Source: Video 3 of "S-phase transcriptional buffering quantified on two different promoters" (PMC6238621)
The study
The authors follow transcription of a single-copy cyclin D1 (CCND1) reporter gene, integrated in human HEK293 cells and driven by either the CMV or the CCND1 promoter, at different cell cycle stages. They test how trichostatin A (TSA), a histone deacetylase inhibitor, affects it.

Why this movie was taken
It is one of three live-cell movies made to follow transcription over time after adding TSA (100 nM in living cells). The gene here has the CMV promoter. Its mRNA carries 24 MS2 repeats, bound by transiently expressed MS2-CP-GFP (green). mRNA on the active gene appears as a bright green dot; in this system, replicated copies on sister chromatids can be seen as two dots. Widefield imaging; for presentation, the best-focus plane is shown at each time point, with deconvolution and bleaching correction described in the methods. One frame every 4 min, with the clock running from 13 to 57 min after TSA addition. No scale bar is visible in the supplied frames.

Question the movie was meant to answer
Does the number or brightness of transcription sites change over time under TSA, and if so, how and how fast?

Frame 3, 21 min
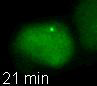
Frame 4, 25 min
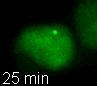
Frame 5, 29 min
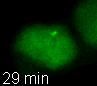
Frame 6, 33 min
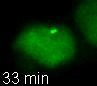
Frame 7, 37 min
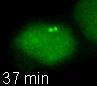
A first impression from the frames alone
The site splits in shape before it gains RNA: possible brief dip in output per copy, then recovery. In the frames, the compact MS2-CP-GFP dot at 25 min becomes a dimmer, two-ended streak at 29 min with nearly the same total signal, and gains about half as much again only at 33 min. If two sister copies were already active at 29 min, each held roughly half the earlier single-site RNA before both refilled. Established: mammalian genes can lower transcription per copy after replication, which buffers the doubled gene dose. Inference: the 29 min frame could be a short shared-output state that is then lost, perhaps sooner because deacetylases are blocked. Alternatives are motion or focus blur, or two overlapping copies that were already active from the start. It rests on one frame.

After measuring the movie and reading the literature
Gene dot splits before its RNA signal rises
In one drug-treated human cell (one event), a glowing active gene stretched into two dots that together held no more RNA signal than the single dot before, and four minutes later each was nearly as bright as the original; the authors already reported this event.

When a gene is copied before cell division, its output could double. In this system two fresh copies normally make together about what one made before. The first reader saw the active gene's dot stretch into two ends at 29 min without more RNA, and gain only at 33 min.

What cannot be tested comes first. Nothing labels the DNA or S phase, no z-stack is supplied and no untreated transition was filmed. The count is one event in one cell, resting on one frame. Of two other movies opened, none shows the transition.

The core observation holds. Elongation goes from 1.09-1.26 to 1.54 at 29 min and stays higher. Summed signal is 2224 at 25 min, 2426 ± 120 at 29 min and 3986 ± 190 at 33 min; apertures agree. Injected pairs show that a doubled signal would have been detected. The gain is +64 to +87%, larger than first written, while the dimming of the peak is slight. A dot that never splits, in Video 1, makes no such step on its bright stretch (0 of 11), though 2 of 21 over all frames when dim.

Several results count against a special dip. A smeared single dot would look the same at 29 min. A free-width fit gives a 23% fall in total. Frame 5 is more elongated than most injected pairs. One copy is equally low at 49 min, and the total later changes 1.44-fold in one step.

Two resolved copies at half signal each is likely (0.75). Whether this is a dip just after replication (0.4) or two copies that overlapped earlier (0.35) is open. Half-signal pairs up to 2 pixels apart look like the early dot, and human sister loci open and close within minutes in late G2. Any role of TSA in shortening a dip is untested.

The paper already reports this event: transcription fell when the Video 3 gene became duplicated and recovered within minutes, a decline 'for a short and transient period'. Fig 5C puts insets on 25, 29 and 33 min. Figs 2, 4, S4, S7 and S8 give fixed-cell context only. What is left as new is a measurement of the summed signal and a caution about earlier overlap. Scored low.

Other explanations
1. Both copies present and overlapping before 29 min, each at half the later output; they become resolvable at 29 min and both rise by 33 min (about 0.35).
For: total unchanged on splitting. Half-flux pairs up to 2 px apart give median ratio 1.05-1.17, within frames 1-4 (1.09-1.26). Source text: EdU-positive cells show single or adjacent genes (Fig S7A). A reviewer noted that single sites occur in early S as well as G1. Human sister loci alternate between unresolved and partly resolved for minutes in late G2.
Against: nothing shows two copies before 29 min in this cell.

2. Focal loss at 29 min: one plane misses light if the copies lie at different depths (about 0.15).
For: one best-focus plane per time point is shown; mean edge gradient is lowest at frame 5.
Against: narrow fitted width, 1.41 px; sector edges show no common change. Cannot be settled without z-stacks.

3. Motion blur of one spot at 29 min (about 0.1).
For: a 5 px smear copies the shape and flux.
Against: two ends persist in 7 of 7 later frames, along axes of 7-28 degrees against 21 degrees at 29 min. The doublet could still have formed after a blurred frame.

Not exclusive of the above: ordinary fluctuation. Total changes x0.77 then x1.44 at 45-53 min, so part of the 29-to-33 min step may be fluctuation.

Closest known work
PMC6238621 (source, opened; nearest): same cell, same frames, same interpretation. Left as new: only the summed-signal measurement and the caution that the copies may have overlapped earlier; no new biology.
PMC4801054 (opened): fixed mouse ES cells; Oct4 and Nanog nascent RNA rises 1.28- and 1.51-fold after replication, while a strong synthetic promoter doubles (1.97). Same buffering idea; no live transition, no TSA.
PMC4891662 (opened): RNA synthesis on new DNA resumes about 30-45 min after replication in human cells. Different method, no TSA; slower than a 4 min step.
PMC6504890 (opened): sister loci alternate between unresolved and partly resolved in late G2. Supports rival 1; no transcription measured.
Yunger 2010 and Padovan-Merhar 2015: known here only as cited by the source; not opened.

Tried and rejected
- Saturation: none in the nucleus of the main movie.
- Bleaching or global intensity change: nuclear median 105-111, too small for a 64-87% step.
- Duplicate frames: adjacent frames differ.
- Global defocus: suggested by the mean edge measure, not supported by sectors away from the dot. Local focal loss is not rejected.
- Free-width two-spot fits on single dots: unstable; replaced by fixed width with bootstrap and injections.
- Video 1 automatic tracking picked wrong peaks in early frames; its values are dropped and replaced by backward tracking, where the earliest dim frames remain uncertain.
- Videos 1 and 2 as repeats: neither contains the transition.

